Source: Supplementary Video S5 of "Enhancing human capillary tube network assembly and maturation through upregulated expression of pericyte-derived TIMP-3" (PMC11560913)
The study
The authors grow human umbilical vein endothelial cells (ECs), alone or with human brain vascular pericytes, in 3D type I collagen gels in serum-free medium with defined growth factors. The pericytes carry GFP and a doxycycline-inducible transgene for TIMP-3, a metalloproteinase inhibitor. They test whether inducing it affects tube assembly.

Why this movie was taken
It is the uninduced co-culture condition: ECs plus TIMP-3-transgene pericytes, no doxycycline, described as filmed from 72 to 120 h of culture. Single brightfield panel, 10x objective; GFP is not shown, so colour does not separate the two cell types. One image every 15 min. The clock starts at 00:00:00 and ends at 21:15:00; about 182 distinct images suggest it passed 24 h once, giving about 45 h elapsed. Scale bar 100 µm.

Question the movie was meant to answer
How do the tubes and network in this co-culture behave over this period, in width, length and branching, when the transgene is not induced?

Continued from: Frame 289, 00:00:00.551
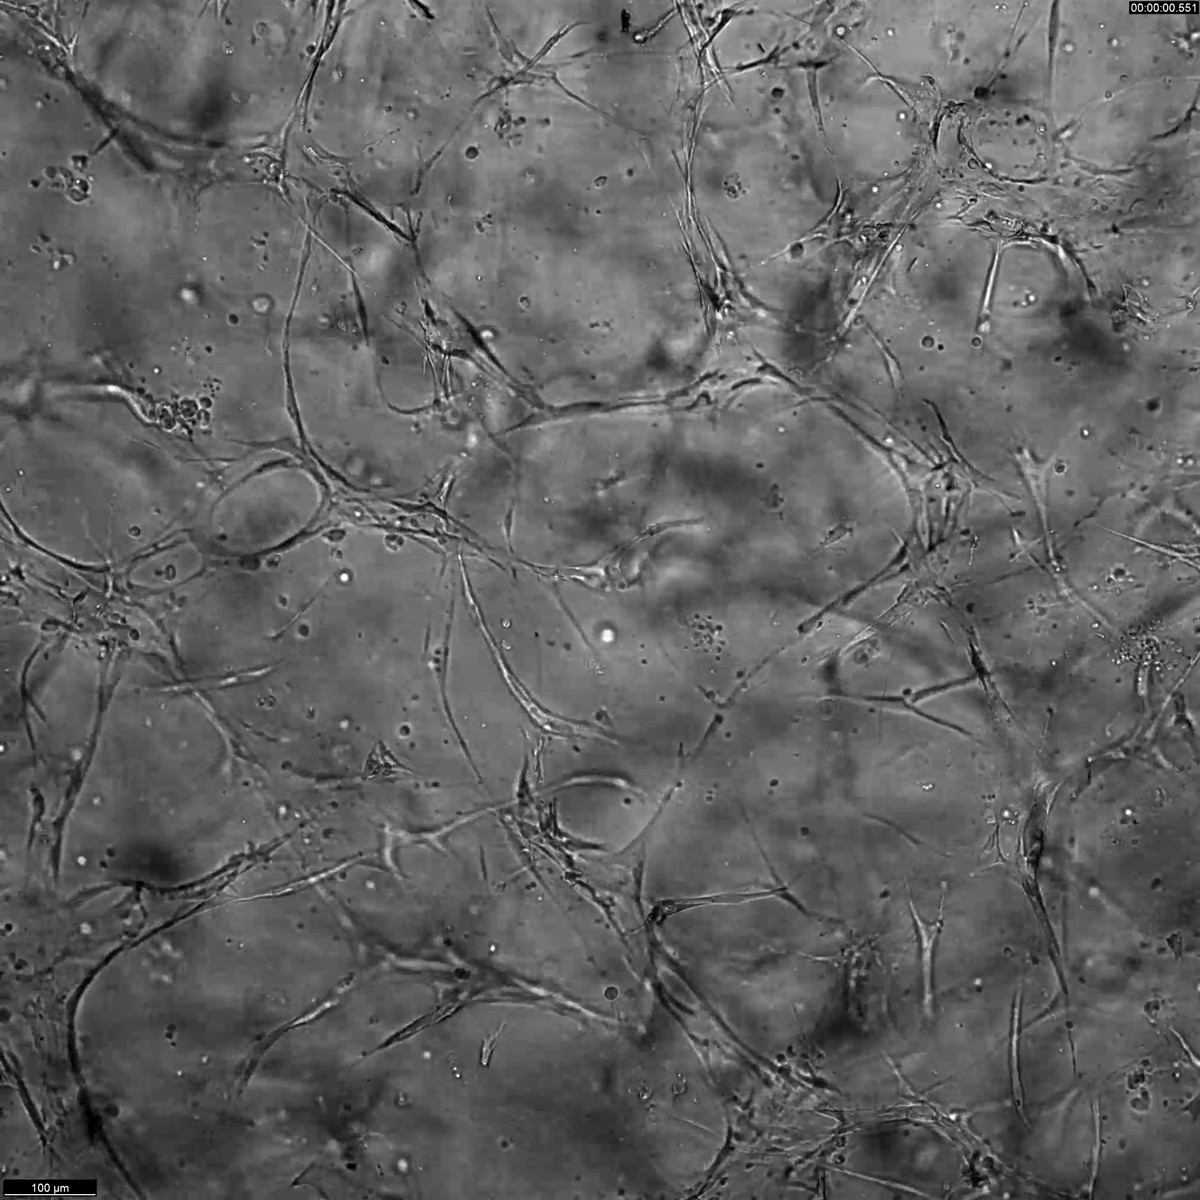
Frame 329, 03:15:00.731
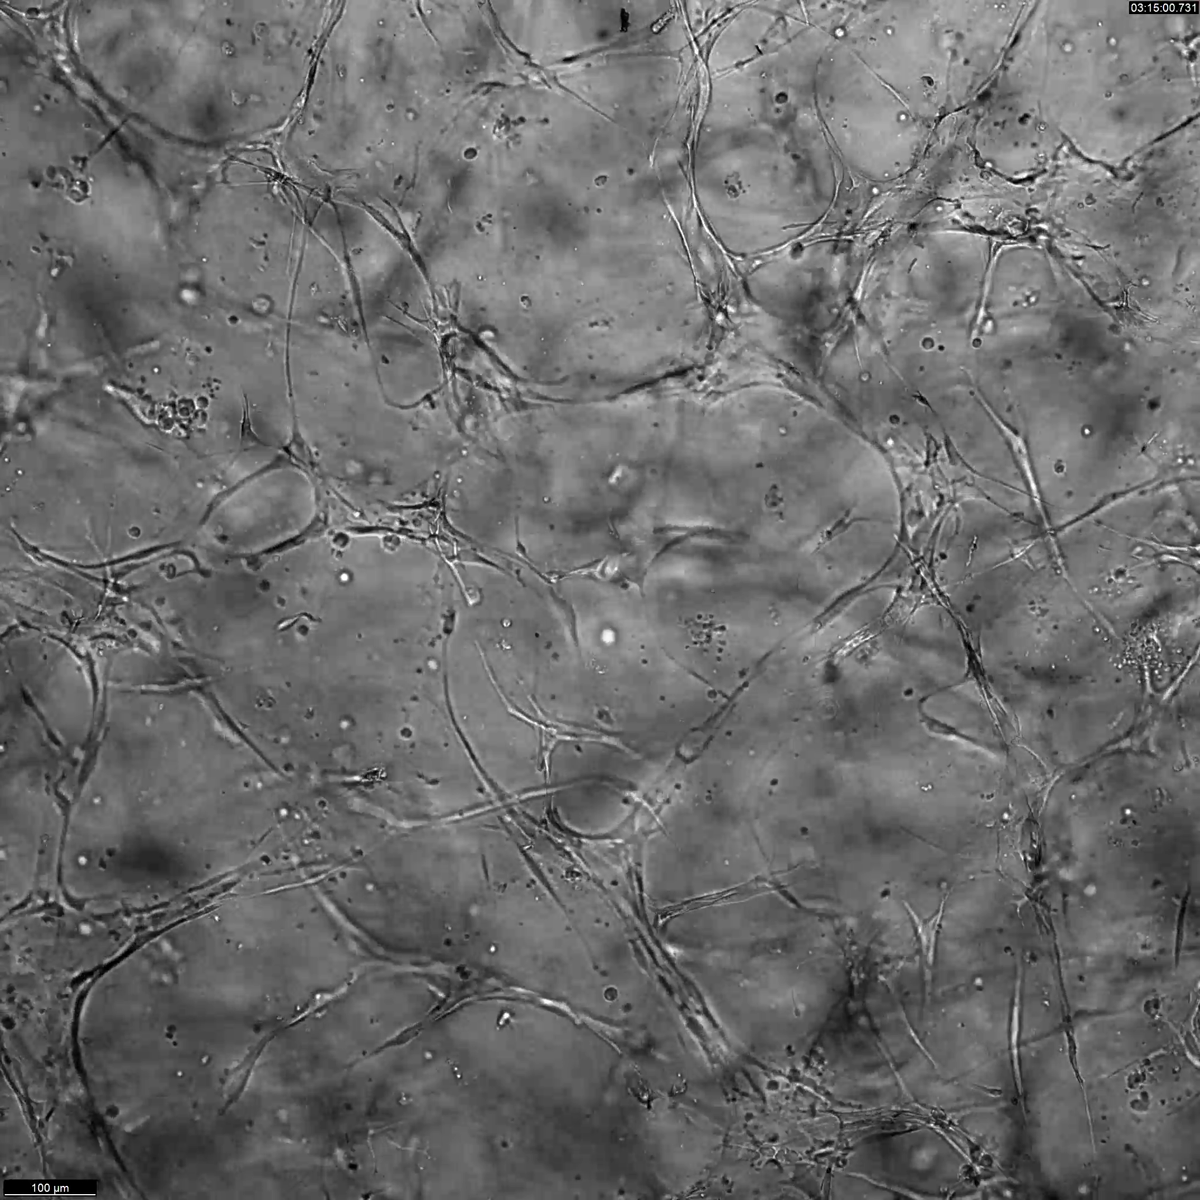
The network is relinking in some places and shedding in others, so the loosening at midnight did not become a general collapse. Above the upper central hub, a process from the upper-right cluster reaches the descending tube by about 01:30. By 03:15 the join is a smooth, continuous curve, probably drawn taut by cell contraction after adhesion held. The cord below the right-hand bundle can again be followed to the lower network, so the midnight gap was reversible or largely a focus effect.

The forked cell beside the bundle lengthens into a spindle with a long upward process and thin trailing strand, consistent with polarized migration by an endothelial cell or pericyte.

Meanwhile, the slender cord descending through the centre parts, leaving a short upper stub and a lower branched remnant, whereas the thin cord beside it persists. The left-hand blind tube fades, though focus may contribute. Paired edges are clearer in the lower central tube, but could be a lumen or side-by-side cords; most other segments remain slender.

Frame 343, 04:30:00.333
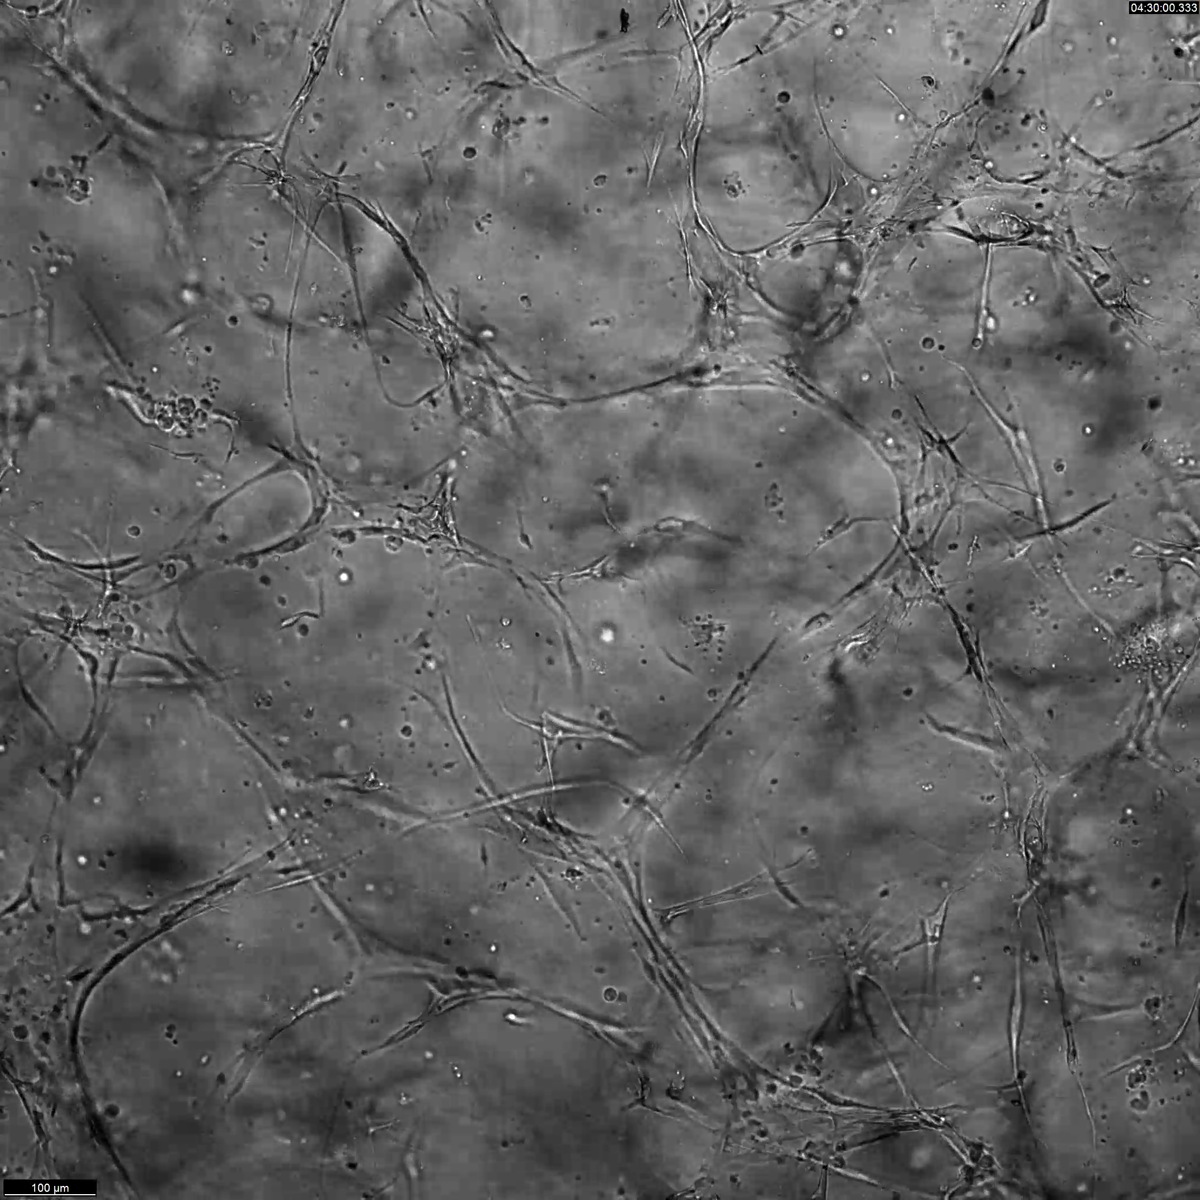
The network keeps trading connections, and the clearest gain is a new closed loop beside the upper central hub. From the junction just above the hub, a process extends down and to the right, meeting one from the right-hand cluster by about 04:00. By 04:30 the two form a smooth curve, so adhesion probably held long enough for contraction to draw the join taut. Across the wide collagen area below, a small spindle-shaped cell lengthens its process until it touches the right-hand bundle, probably as an endothelial bridge, though a pericyte could do the same.

Losses continue in parallel. The cord below that bundle parts again, leaving a blunt upper stub offset from its lower half, so the relinking I described at 03:15 was short-lived. Farther right, the cord that ran out of view withdraws to a short spindle, though focus may exaggerate this. The hub's main tube persists without widening; brightfield cannot show whether the new loop is open.

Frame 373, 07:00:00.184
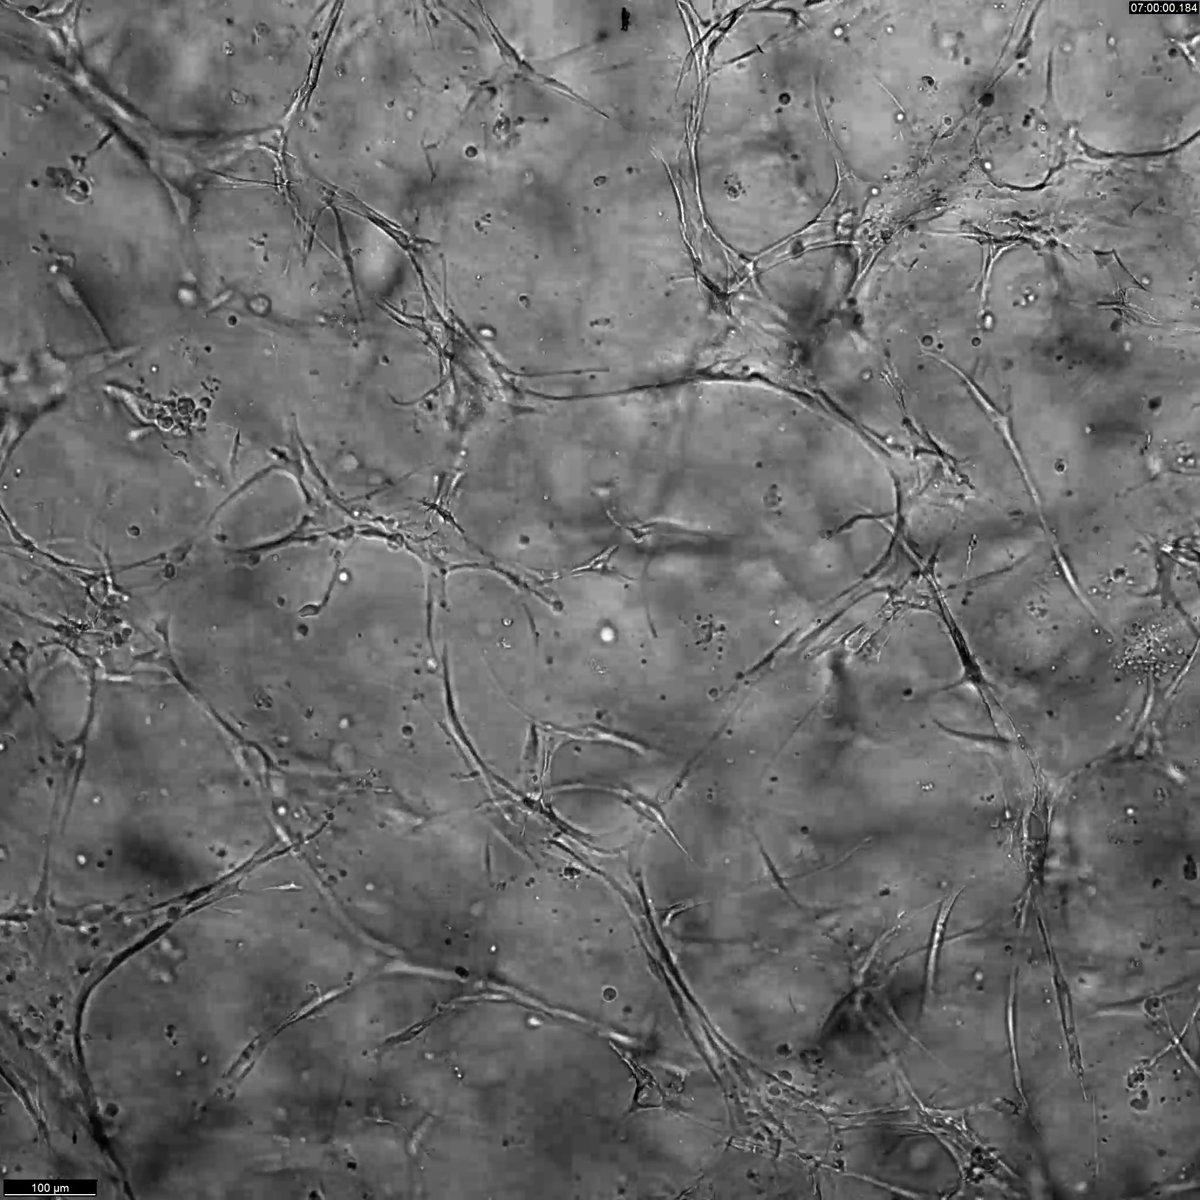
The network is swapping its weak links for a new central path. The left-central cell cluster sends a two-edged process downward from about 05:15 until it meets the waiting end of the free cord below. They touch by about 05:45, look gapped at 06:00–06:30, and by 06:45–07:00 form a continuous, gently curved link about 250 µm long to the lower central tube. This is probably protrusion followed by adhesion and tension, though focus may contribute to the gap. The left-hand blind tube also curves up toward a cluster at the margin, and thin strands again span the gap below the right-hand bundle, so that connection keeps cycling between loss and repair.

In exchange, two slender cords descending from the upper-left tube break and leave stubs. The new loop beside the upper central hub loses its lower arc by about 05:45, so the adhesion I inferred did not last, unless the arc left the focal plane. The hub's main tube persists without clear widening. The lower central tube keeps its paired edges, consistent with a lumen or two adjacent cords.

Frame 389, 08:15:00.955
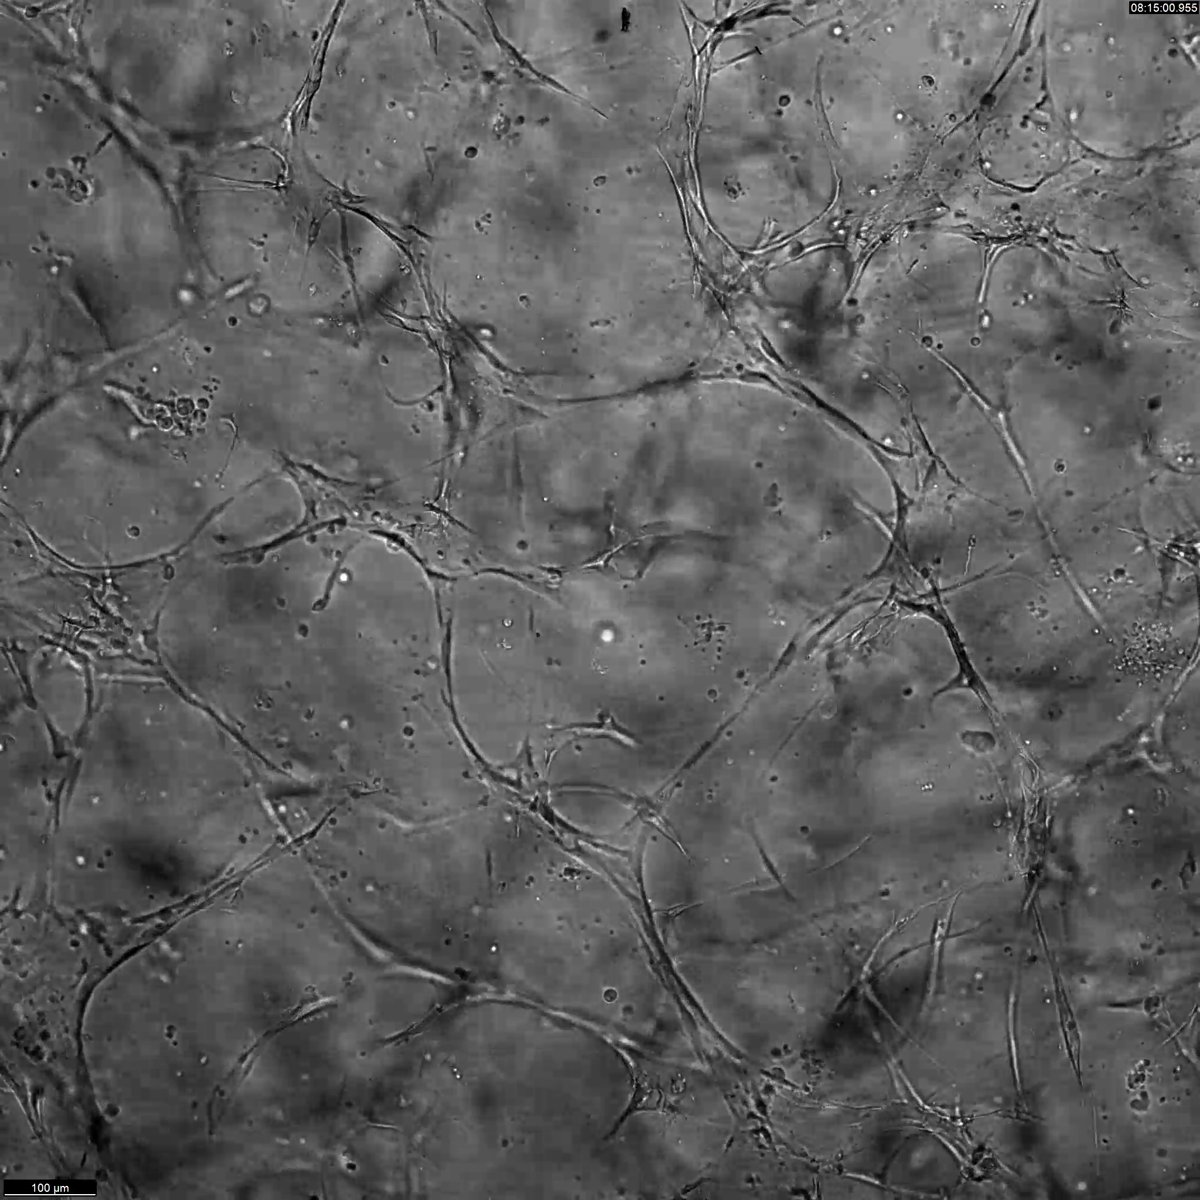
The network is rebuilding direct paths, with weak joins becoming taut cords in about an hour. Between the upper central hub and the long arched tube, a broad, spread web draws into a narrow dark cord by about 07:45 and persists, probably as contractile cells pull in their edges and gather collagen between them. The strands below the right-hand bundle likewise firm into one traceable cord reaching the lower central tube, so that much-broken link is in a repair phase. A vertical link from the upper-left tube to the left-central cluster also becomes clearer. A pale tube from the cluster at the left margin can be followed over 100 µm farther inward, but the same stretch was traceable at 06:30, so this is probably focus rather than growth.

Losses are smaller. A spiky cell beside the arch first hooks outward, then withdraws most of its processes by about 07:45, and a lower-left side branch detaches into a free spindle. The connected tubes stay slender, so the gain is in continuity; open lumens remain unproven.

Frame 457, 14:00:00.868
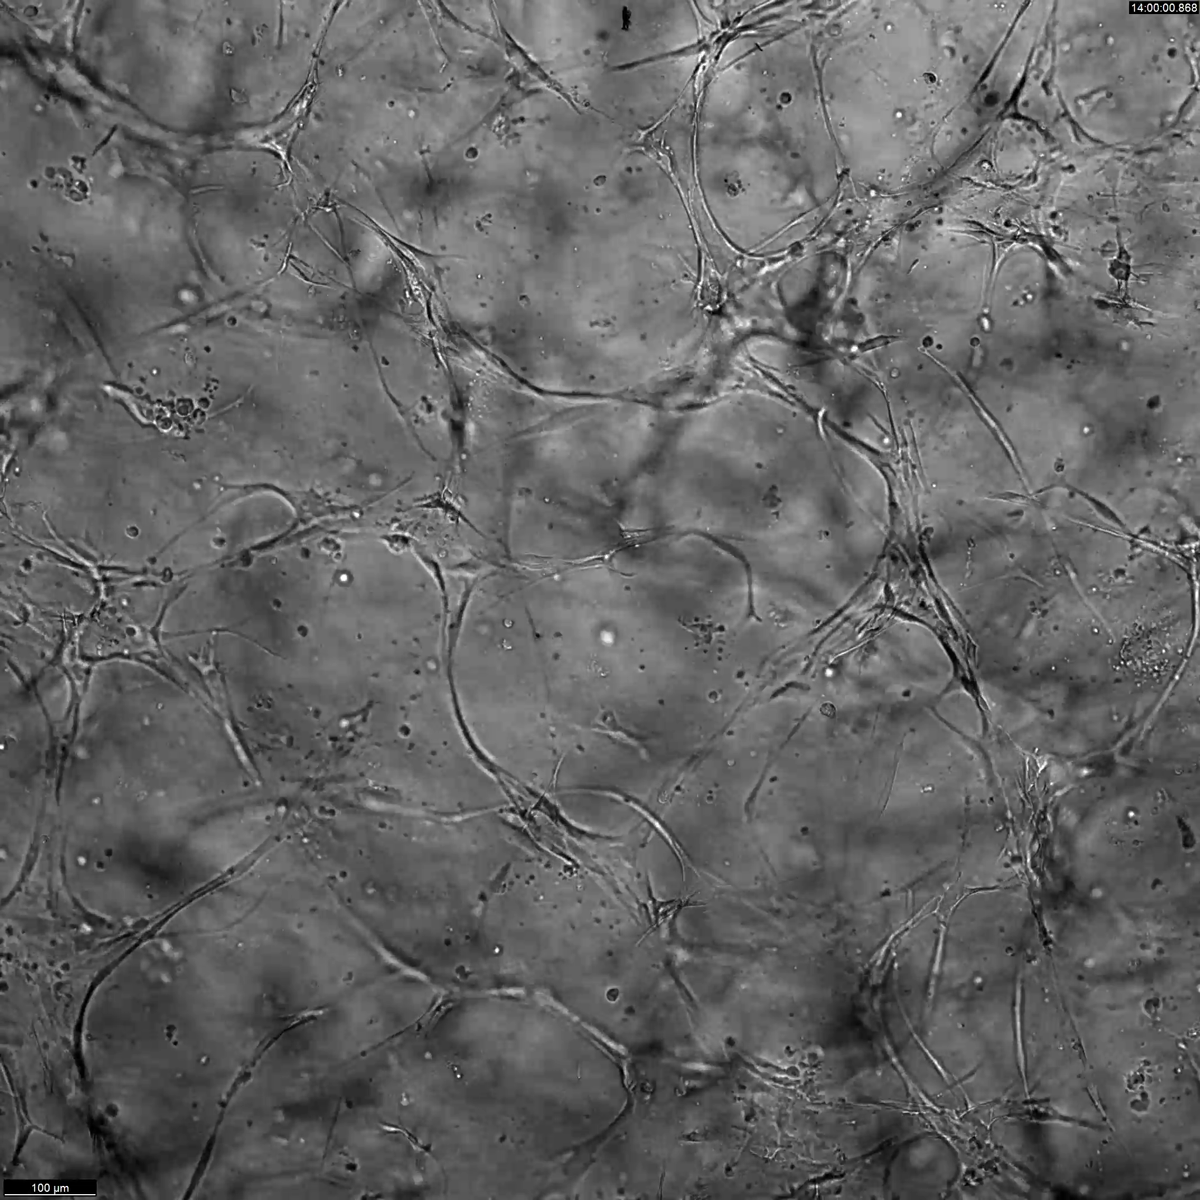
The network is shifting its load-bearing routes, and this time a major tube is lost. The lower central tube, whose paired walls had persisted for hours, thins from about 10:15 and mostly disappears between about 11:30 and 13:00, leaving a spiky cell and short remnants. This probably reflects lost adhesion and retraction, though part may have left focus. The link below the right-hand bundle is interrupted again, so the repair I described at 08:15 did not last. A straight left-hand cord also forms by about 09:15, then parts by about 13:00.

Gains occur alongside. The free cord in the central collagen lengthens, then its tip turns sharply downward, mostly between about 11:30 and 13:00, adding nearly 100 µm, probably steered by traction on collagen. Additional strands gather alongside the right-hand bundle, and a cord now connects the lower-left tube with the lower central junction. At the hub, one leg rounds into a granular foot, perhaps a contracting or dying cell. The net result is redistribution without clear general widening.

